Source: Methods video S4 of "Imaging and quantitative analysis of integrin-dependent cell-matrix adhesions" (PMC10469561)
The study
A methods paper on labelling, filming and measuring the structures by which cells attach to the extracellular matrix through integrins, in fixed and living cells of several types.

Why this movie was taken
It is the live-imaging example for hemidesmosomes, adhesions that contain integrin α6β4. The cells are human PA-JEB keratinocytes (from pyloric atresia-junctional epidermolysis bullosa) stably transduced with integrin β4 carrying eGFP on its cytoplasmic tail. They were kept for a day in high-calcium medium with serum before filming and treated with EGF (50 ng/mL); the protocol adds it 30 min after the start, but no label in the end frames marks this. Left panel: transmitted light (DIC), showing cell outlines. Right panel: β4-eGFP (green) in the same field. 63× oil objective, one frame every 5 min, printed clock from 0 to 685 min. The protocol section calls it TIRF; the video legend says a Leica SP8 confocal. No scale bar is visible in the end frames.

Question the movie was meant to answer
How do the cells and their β4-eGFP distribution behave over about 11.5 h with EGF treatment?

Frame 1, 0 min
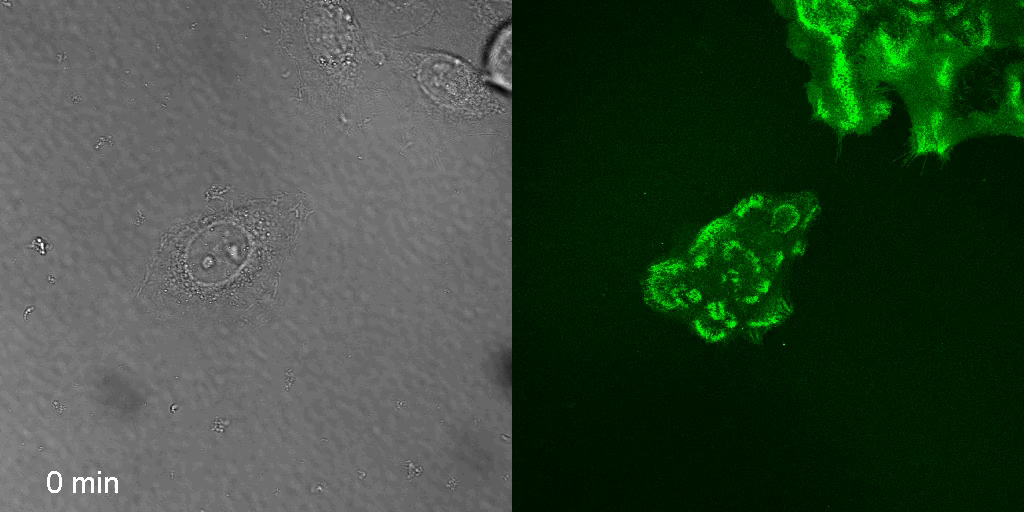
These keratinocytes hold onto the substrate through hemidesmosomes, in which integrin α6β4 binds laminin-332, a matrix protein that keratinocytes themselves deposit. Inside the cell, the long β4 tail binds plectin, which links the adhesion to keratin filaments rather than actin. PA-JEB cells carry a β4 defect, so the introduced β4-eGFP supplies this integrin and reports where it sits. In other work, EGF signalling leads to phosphorylation of the β4 tail, which weakens plectin binding and favours hemidesmosome disassembly. The experiment asks whether the adhesions and cell movement change together. By the protocol, EGF has not yet been added, so this is the baseline.

A lone cell and the edge of a small colony are both spread and attached. The lone cell has gathered β4 into dense patches, arcs and a ring along its margin and beneath its body, with little between them. The patches are finely perforated, as expected of hemidesmosome clusters; the gaps probably hold other adhesions or actin structures. Colony cells also show diffuse β4 between their clusters, probably unclustered integrin in the membrane. Thin β4-bearing fibres extend from the colony edge, perhaps retraction fibres left by earlier movement. A single frame cannot show whether any of these adhesions are stable or turning over.

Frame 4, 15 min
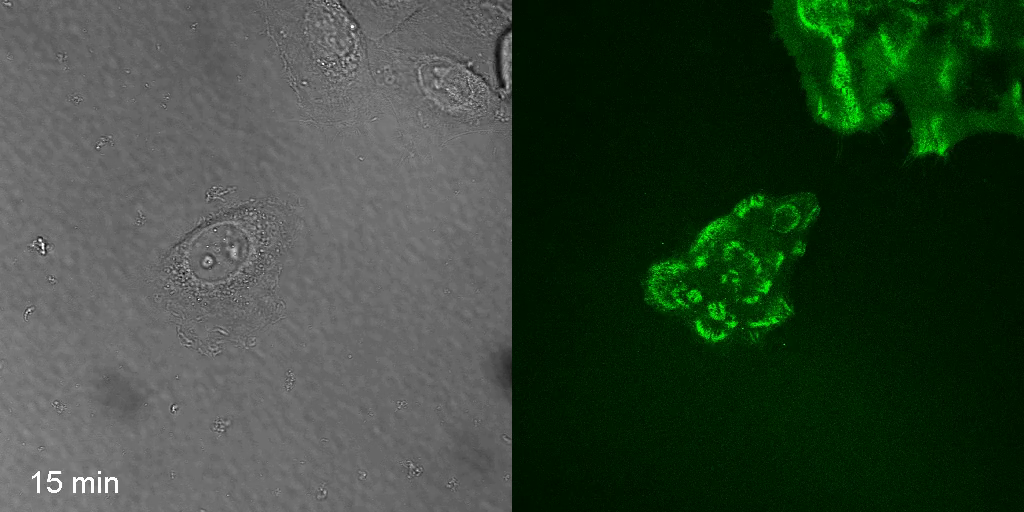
Before the scheduled EGF addition, the lone keratinocyte holds its hemidesmosomes in place while its edge stays active. Each β4 patch, arc and ring keeps its position and nearly its shape through 15 min, so the clusters persist on this timescale. That fits anchorage to laminin outside and, through plectin, to keratin inside. Individual α6β4 molecules could still be exchanging within a patch that looks unchanged; only a bleaching-recovery experiment would show that.

Meanwhile, folds appear along the margin facing away from the colony, faint at 10 min and clear at 15 min. They are probably actin-driven ruffles, although a focus shift may sharpen them, and no β4 clusters form further out.

The colony's main β4 clusters also remain. Its fine edge fibres vary more: several shorten or disappear while others reappear, so some may be active filopodia rather than only the retraction fibres I suggested earlier. Slight dimming in the colony is too weak to indicate disassembly.

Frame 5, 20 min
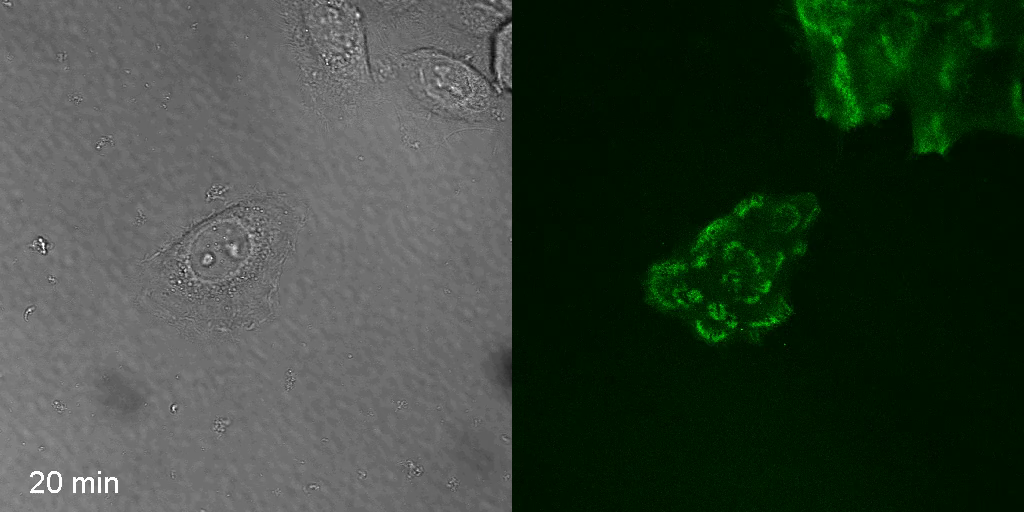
The lone keratinocyte still holds its hemidesmosomes in place. The same β4 arcs, patches and perforated clusters remain where they were, with no new ones beyond them. β4-eGFP falls to about 60% of its earlier brightness in the lone cell and drops in the colony too, and the ring near the lone cell's tip, already faint on one side, is now only partly visible. Because the loss comes within 5 min, affects the whole field and hardly blurs the pattern, a change in illumination or detection explains it better than disassembly. EGF should also not yet be present.

The colony cell facing open substrate probably pulled in part of its free flank. Its diffuse β4 border lies further inward, and the transmitted-light outline moves the same way, while its long β4 cluster stays put. That would fit withdrawal of a thin, weakly anchored lamella past stable hemidesmosomes, though the dimming may exaggerate it. The lone cell's marginal folds are less distinct, so its ruffling may have eased, but one frame is too little to be certain.

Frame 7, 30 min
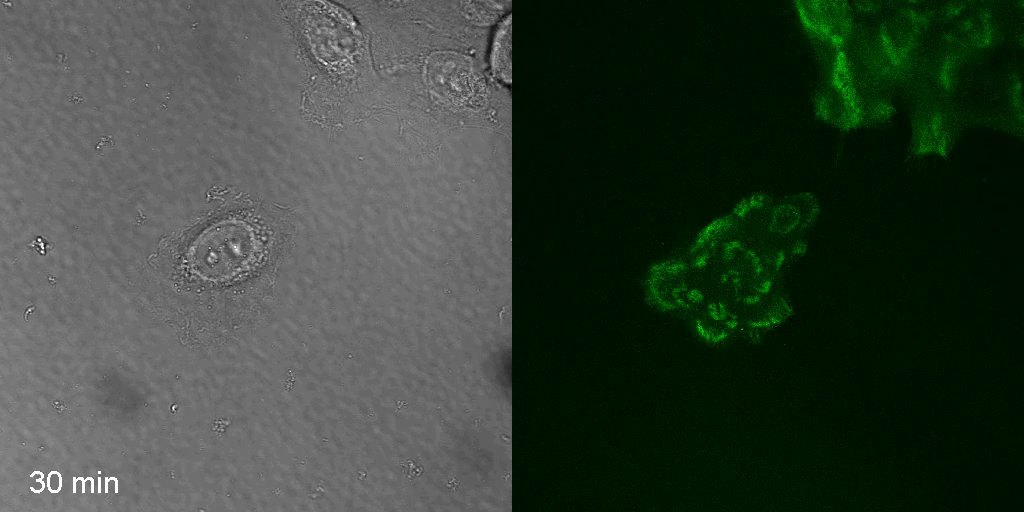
The lone keratinocyte draws its thick body in around the nucleus while its hemidesmosomes hold. By 25 min fine, wavy folds trace much of its margin, and by 30 min the granules spread through the cell have packed around the nucleus. The granular region shrinks by about a quarter from 20 min and leaves a broad, thin lamella. Actomyosin contraction probably drives this. Ruffled edges also show in front of the colony cells, so the activity is shared. Ruffling is a quick, classic effect of EGF, but both it and the compaction begin before the scheduled addition, so I can't credit EGF.

The lamella's edge follows the outline of the β4 footprint. The arcs and patches therefore anchor the lamella itself and keep their places while the cell contents move inward. β4 brightness stays at just over half its first level with the pattern intact, so the dimming is still not disassembly. The short β4 streak beside the tip ring has become fainter and more diffuse, a possible local loosening. One β4-bearing fibre at the colony edge looks longer, so it is probably extending.

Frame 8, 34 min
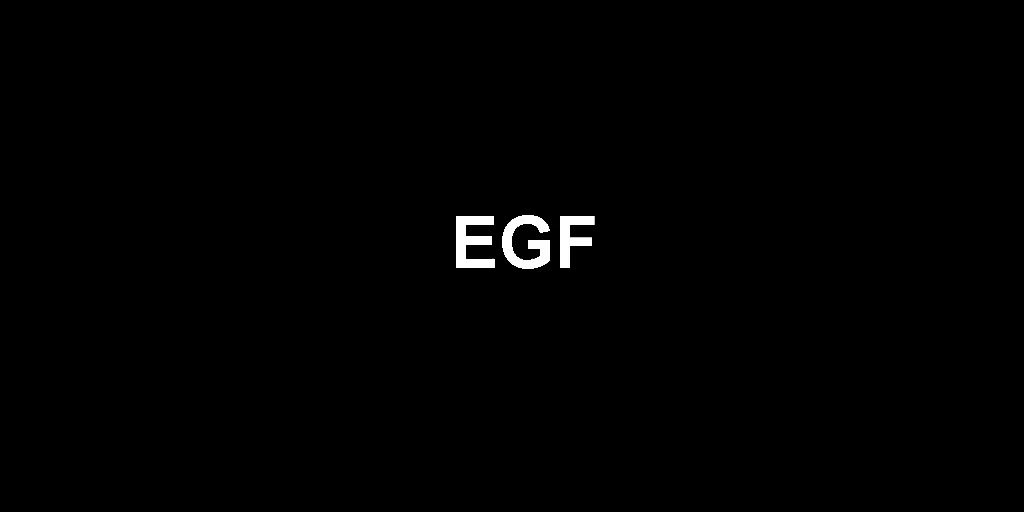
The keratinocytes now receive EGF: this title card carries no cell image and no clock, but it follows the 30 min frame, in keeping with the protocol. The outer ruffles and the gathering of the lone cell's body by 30 min therefore probably belong to the baseline, so these cells already remodel without added EGF, perhaps helped by the serum.

In other work, EGF binding activates EGFR within minutes. Rac and PI3K signalling then drives actin ruffling, while ERK and its downstream kinase RSK phosphorylate serines 1356 and 1364 in the β4 tail, and RSK1 adds threonine 1736. Each change weakens a contact with plectin. In PA-JEB/β4 keratinocytes deprived of growth factors, 30 min of the same EGF dose left hemidesmosomes fewer and more diffuse, and blocking this kinase pathway prevented it (PMC4651554). None of this is visible yet. The useful comparison is with the baseline, where the lone cell's main β4 arcs and patches stayed in place for 30 min; sustained loss or relocation beyond field-wide dimming would suggest a response, although without an untreated control timing alone cannot prove EGF caused it.

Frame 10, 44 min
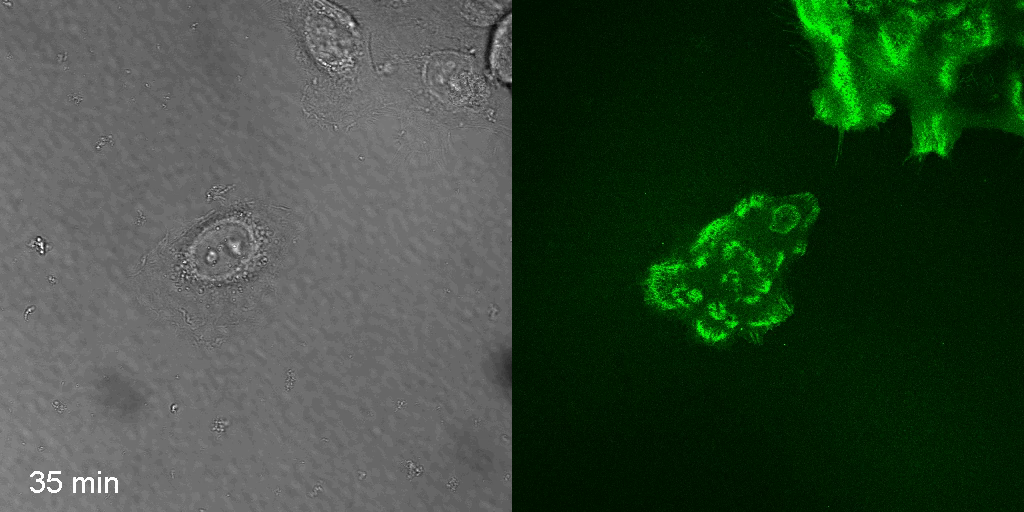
The keratinocytes have had EGF for only about 5 min if it was added on schedule (the printed clock reads 35 min), and their hemidesmosomes have not visibly come apart. β4-eGFP returns to its first brightness across the field, with the same arcs and patches, so the dip at 20-30 min did not reflect lost integrin. The lone cell keeps its marginal β4 arcs, its perforated patches under the body and a now complete ring near its tip; the colony keeps its dense β4 clusters. EGFR and ERK are probably already active, since in other cells they respond within minutes, but phosphorylating the β4 tail need not empty a whole cluster at once. Many α6β4–laminin and plectin links share the load, so early loosening could pass unseen.

The lone cell's body also stays as it was just before EGF, with granules packed around the nucleus, while the thin lamella still reaches out to the β4 arcs. EGF has not yet changed that shape.

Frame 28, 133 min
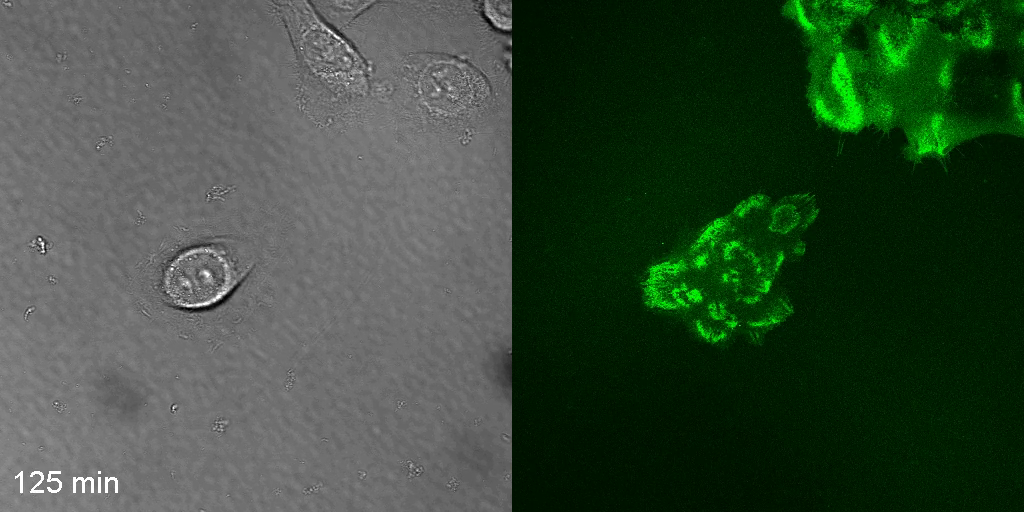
About 95 min after the scheduled EGF addition, the colony's leading cells are moving and rebuilding adhesions locally, while the lone cell's hemidesmosomes hold. Between 95 and 125 min on the clock, a lamella carrying diffuse β4 fills the notch between two anchored projections. The β4 patch flanking that notch fades while the dense cluster beside it stays bright, so local disassembly or dispersal explains this better than defocus. Phosphorylation of the β4 tail, loosening plectin, could contribute, but α6β4 internalisation or membrane tension could too. A gap opens behind one of these cells as its body elongates, probably from contraction or loosened contact.

In the lone cell, the nucleus and surrounding thick body shift away from the colony by 65 min, become more compact until about 105 min, then partly relax. The β4 arcs and ring barely move, so the cell can shift its contents over stable anchors. Fine streaks near its tip come and go, probably short-lived β4-bearing membrane folds or fibres. Growth-factor-deprived PA-JEB/β4 cells lost hemidesmosomes within 30 min of EGF (PMC4651554), so this cell's persistence is notable; serum and high calcium may have made it less responsive.

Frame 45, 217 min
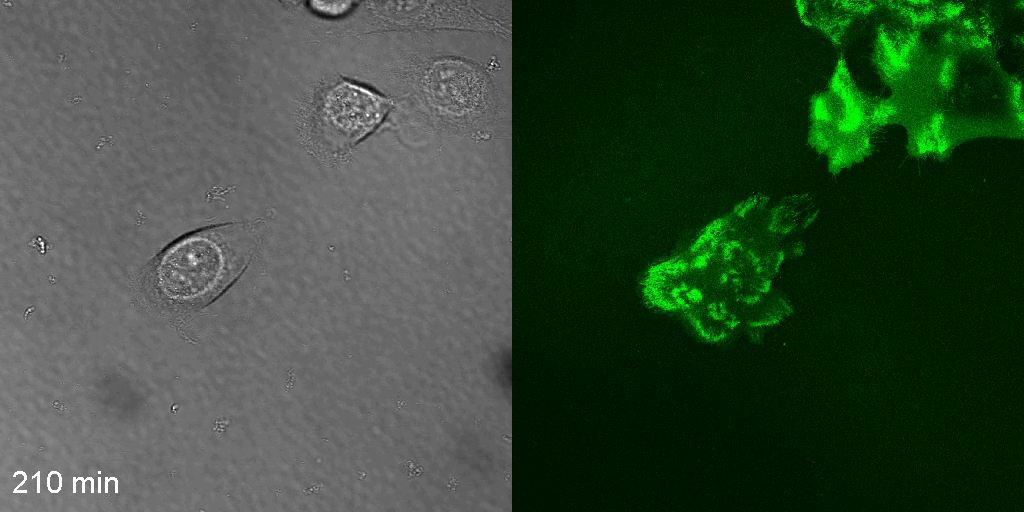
About 3 h after the scheduled EGF addition, the colony's leading cell is breaking partly free and repolarising. It pushes a β4-bearing lamella sideways between 140 and 180 min on the clock, then withdraws it. By 185 min its broad, stretched rear sheet has pulled in, leaving one pointed, β4-rich contact with the colony that persists, and gaps open beside its neighbours; by 210 min a new lamella points toward the lone cell. Its dense β4 cluster reshapes but persists and forms the rear point, so repolarisation doesn't require complete hemidesmosome loss. Brighter patches in the new lamella may be new clusters or concentrated membrane. A rounded cell behind it pinches into two at 175 min, so it probably divided, which may have loosened that rear contact.

The lone cell compacts until about 155 min, then elongates toward its tip. Its marginal arcs hold, but the tip ring progressively breaks into faint streaks. Nearby arcs remain clear, favouring local disassembly over defocus. EGF-driven loosening of β4 from plectin could contribute, as could ordinary turnover or membrane tension.

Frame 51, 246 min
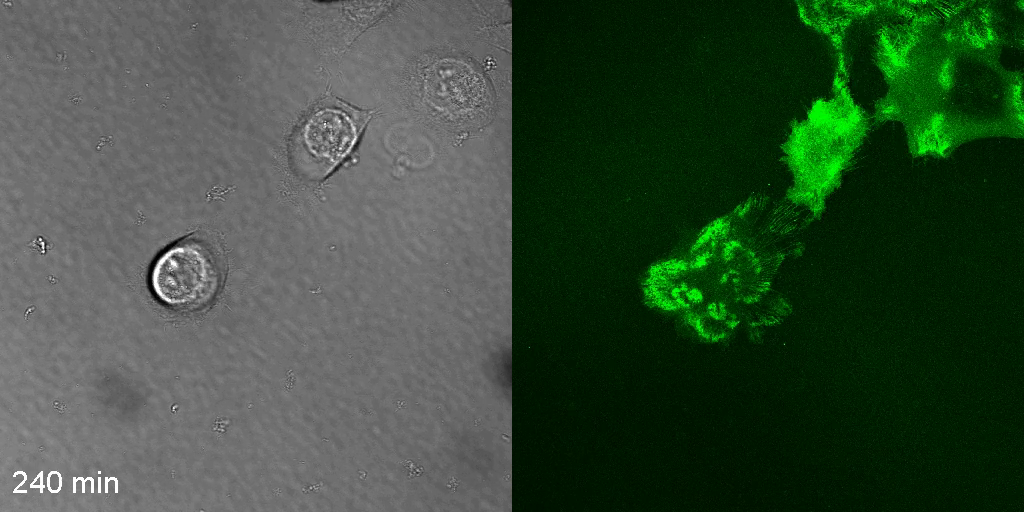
The colony's leading cell is migrating toward the lone cell, almost free of its neighbours. Its side bridge thins and parts by about 230 min, and its rear tail stretches but still joins the colony. A thin β4-bearing protrusion reaches the lone cell's tip at 235 min and widens into a lamella by 240. Its two dense β4 clusters, still distinct at 225, blur into a bright, diffuse sheet while nearby colony clusters stay sharp. This suggests hemidesmosomes dispersing into mobile membrane integrin, consistent with EGF-driven loosening from plectin, although cell crowding or a thicker body could mask them.

The lone cell retracts from its tip before contact, so touch cannot have triggered it. Its body rounds by 220 and compacts by 240, while its far-side arcs hold. β4 streaks radiate from the withdrawn side, so the tip ring's breakup now looks largely like retraction fibres forming rather than simple disassembly. Contractility or early mitotic rounding could cause this; no division is visible.

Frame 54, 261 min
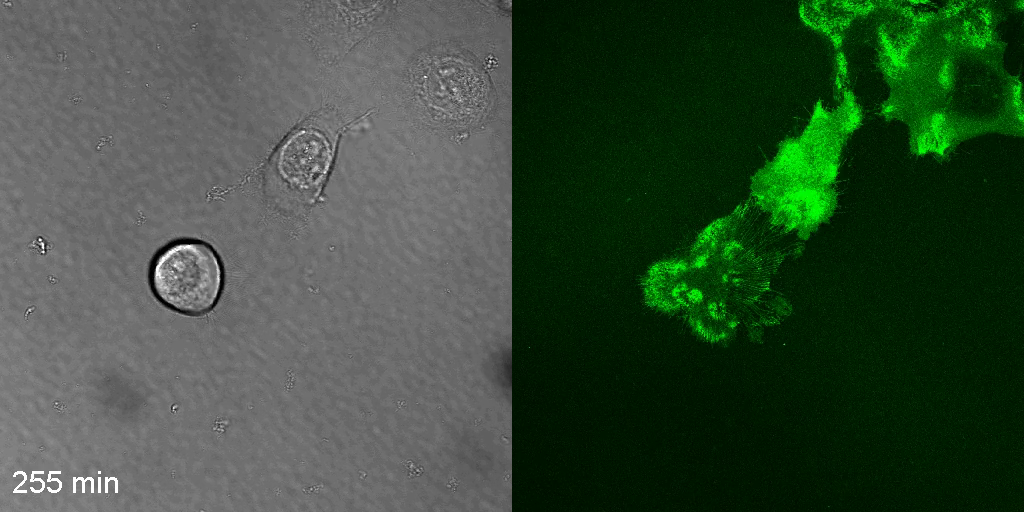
The lone keratinocyte is now probably entering mitosis: over 15 min it completes its rounding, with a steep, sharply refractile edge replacing the last flattened lamella, and the nucleus and nucleoli lose definition. Simple contraction could look similar, and no chromosomes or division are visible.

Its β4 footprint stays far wider than the rounded body. The marginal arcs and perforated patches keep their positions, so the adhesions outlast the withdrawal, though some become more streaky. The β4 streaks lengthen and multiply toward the withdrawn side, supporting retraction fibres that tether the cell. In other cells such fibres guide spindle orientation and respreading.

Meanwhile the migrating cell advances over these fibres. Its front broadens and its rear narrows, while a thin, patchy β4 strand still links it to the colony. A bright β4 patch builds up behind the leading edge by 250 min, either reclustering integrin or folded membrane. The neighbouring colony clusters hold, so the changes remain cell-specific despite shared EGF exposure.

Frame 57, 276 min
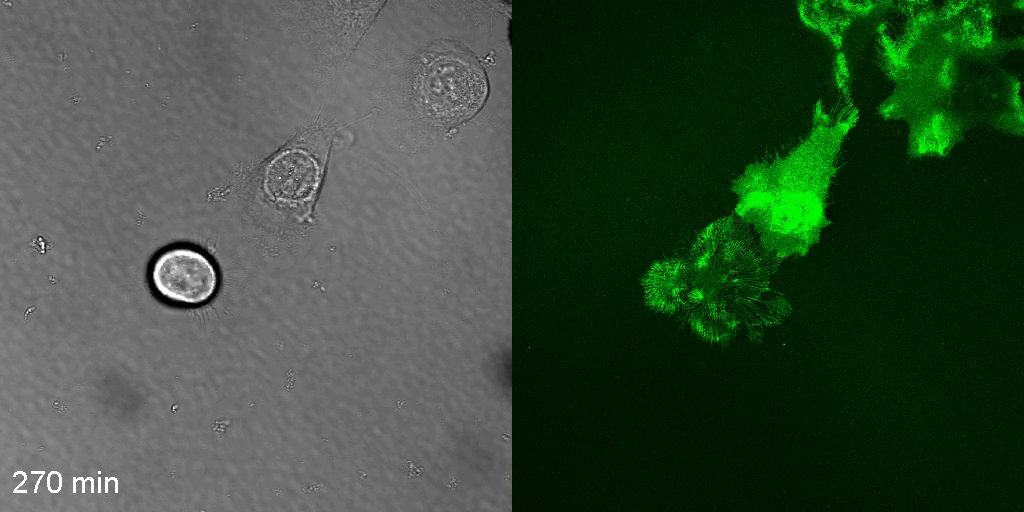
The lone keratinocyte is converting its remaining adhesions into tethers as rounding nears completion. Its body shrinks into a slightly oval, highly refractile shape, and the β4 patches still distinct beneath it at 255 min fade over the next 10-15 min into fine streaks radiating around the footprint. The outer boundary barely moves, so the marginal attachments hold while many inner clusters disperse or are drawn out. If this is mitosis, CDK1 could contribute: in other cells it phosphorylates plectin and releases it from intermediate filaments. That would be an alternative to EGF, and pulling by the rising body could add to it.

The migrating cell advances and widens at the front. The β4 patch ahead of its nucleus now lies over the lone cell's old tip ring, where β4 becomes about 1.3 times as bright as the cell's typical level, and a second patch begins over the adjoining old marginal arc. That placement favours reclustering on laminin the lone cell left, over folded membrane. A dimmer lamella extends beyond. Its rear frays into parallel β4 fibres by 265 min, probably retraction fibres, as contraction pulls against the strand still near the colony. Nearby colony clusters persist.

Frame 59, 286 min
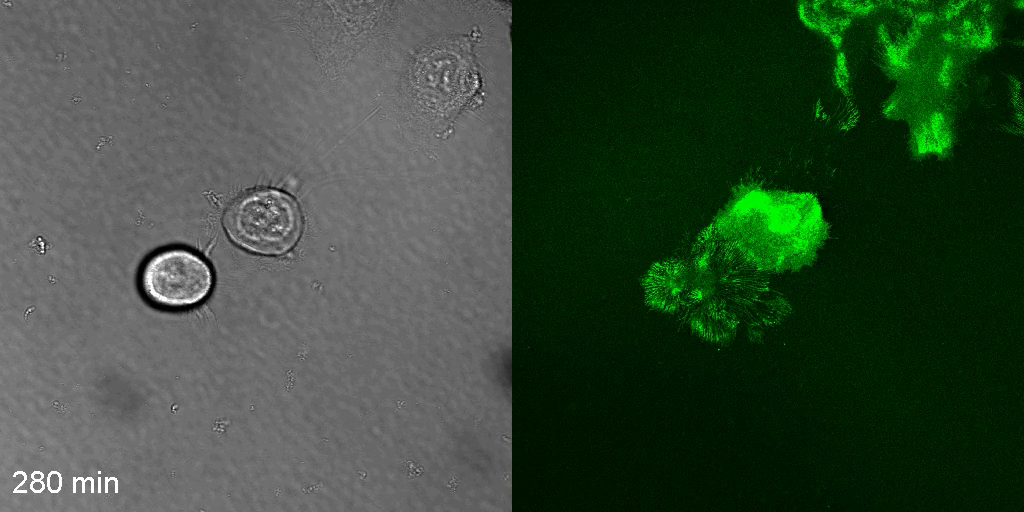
The migrating keratinocyte breaks free by releasing its rear. At 275 min on the clock its tail still reaches the frayed fibres near the colony. Five minutes later the tail has gone and the body is compact, while the front has advanced only slightly. Recoil of a stretched, contractile tail, probably driven by myosin, fits this abrupt change better than forward crawling.

The rear fibres leave β4 streaks at their old site, with faint specks along the path. Some integrin therefore stayed on the matrix as membrane broke behind the cell, so release did not require every α6β4–laminin bond to let go.

The nucleus slides forward over the bright β4 patch, which stays fixed on the lone cell's old tip ring, while the patch on the old marginal arc brightens. That strengthens the case for anchored, reclustered integrin on sites the lone cell had used, although thick membrane could add to the signal.

A neighbouring colony cell withdraws a diffuse β4 lamella from its flank, but its dense clusters hold. The lone cell stays round on its radiating fibres, and no division is visible.

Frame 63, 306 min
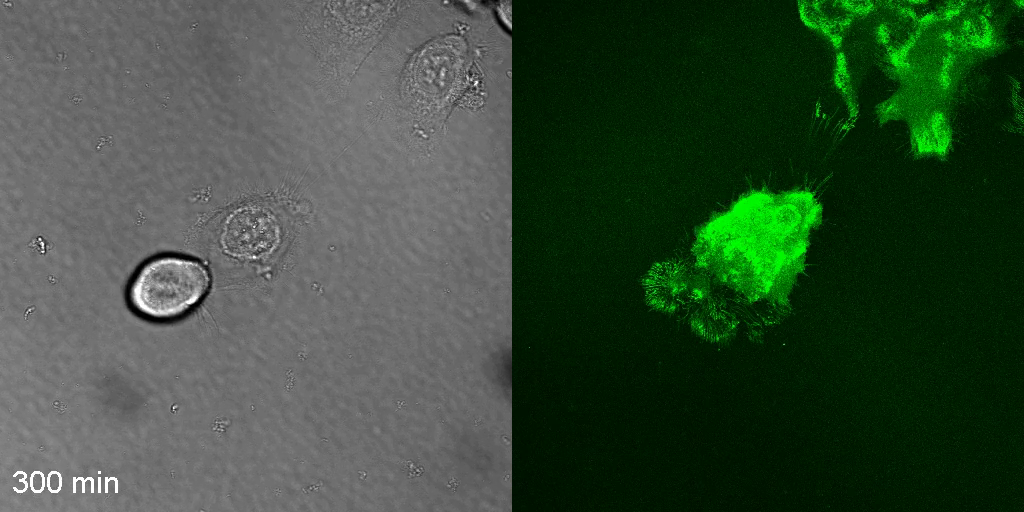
The migrating keratinocyte, freed of its tail, is respreading and building a β4-rich footprint on the lone cell's old adhesion sites. Its rear corner first pulls in, leaving an arc of β4 spots at 285 min on the clock, then fills again by 295. Meanwhile its refractile body flattens, its front advances over the lone cell's fibres and fine β4 spikes fringe its margin. Released tail tension probably lets the membrane spread again. A small ring behind the nucleus stays fixed as the nucleus moves forward; it and the bright patch beside it sit on the lone cell's former tip ring and marginal arc, and grainy patches appear toward the front. This favours new α6β4 clustering on laminin left by the lone cell, although integrin it left behind may contribute. Sustained EGF therefore doesn't prevent this build-up.

The lone cell stays round, then becomes more oval and shifts slightly away. Contact or mitotic elongation could explain this; no division is visible.

Fibres at the colony strand lengthen toward the migrating cell, so some streaks I called remnants probably belong to a living colony-cell process.

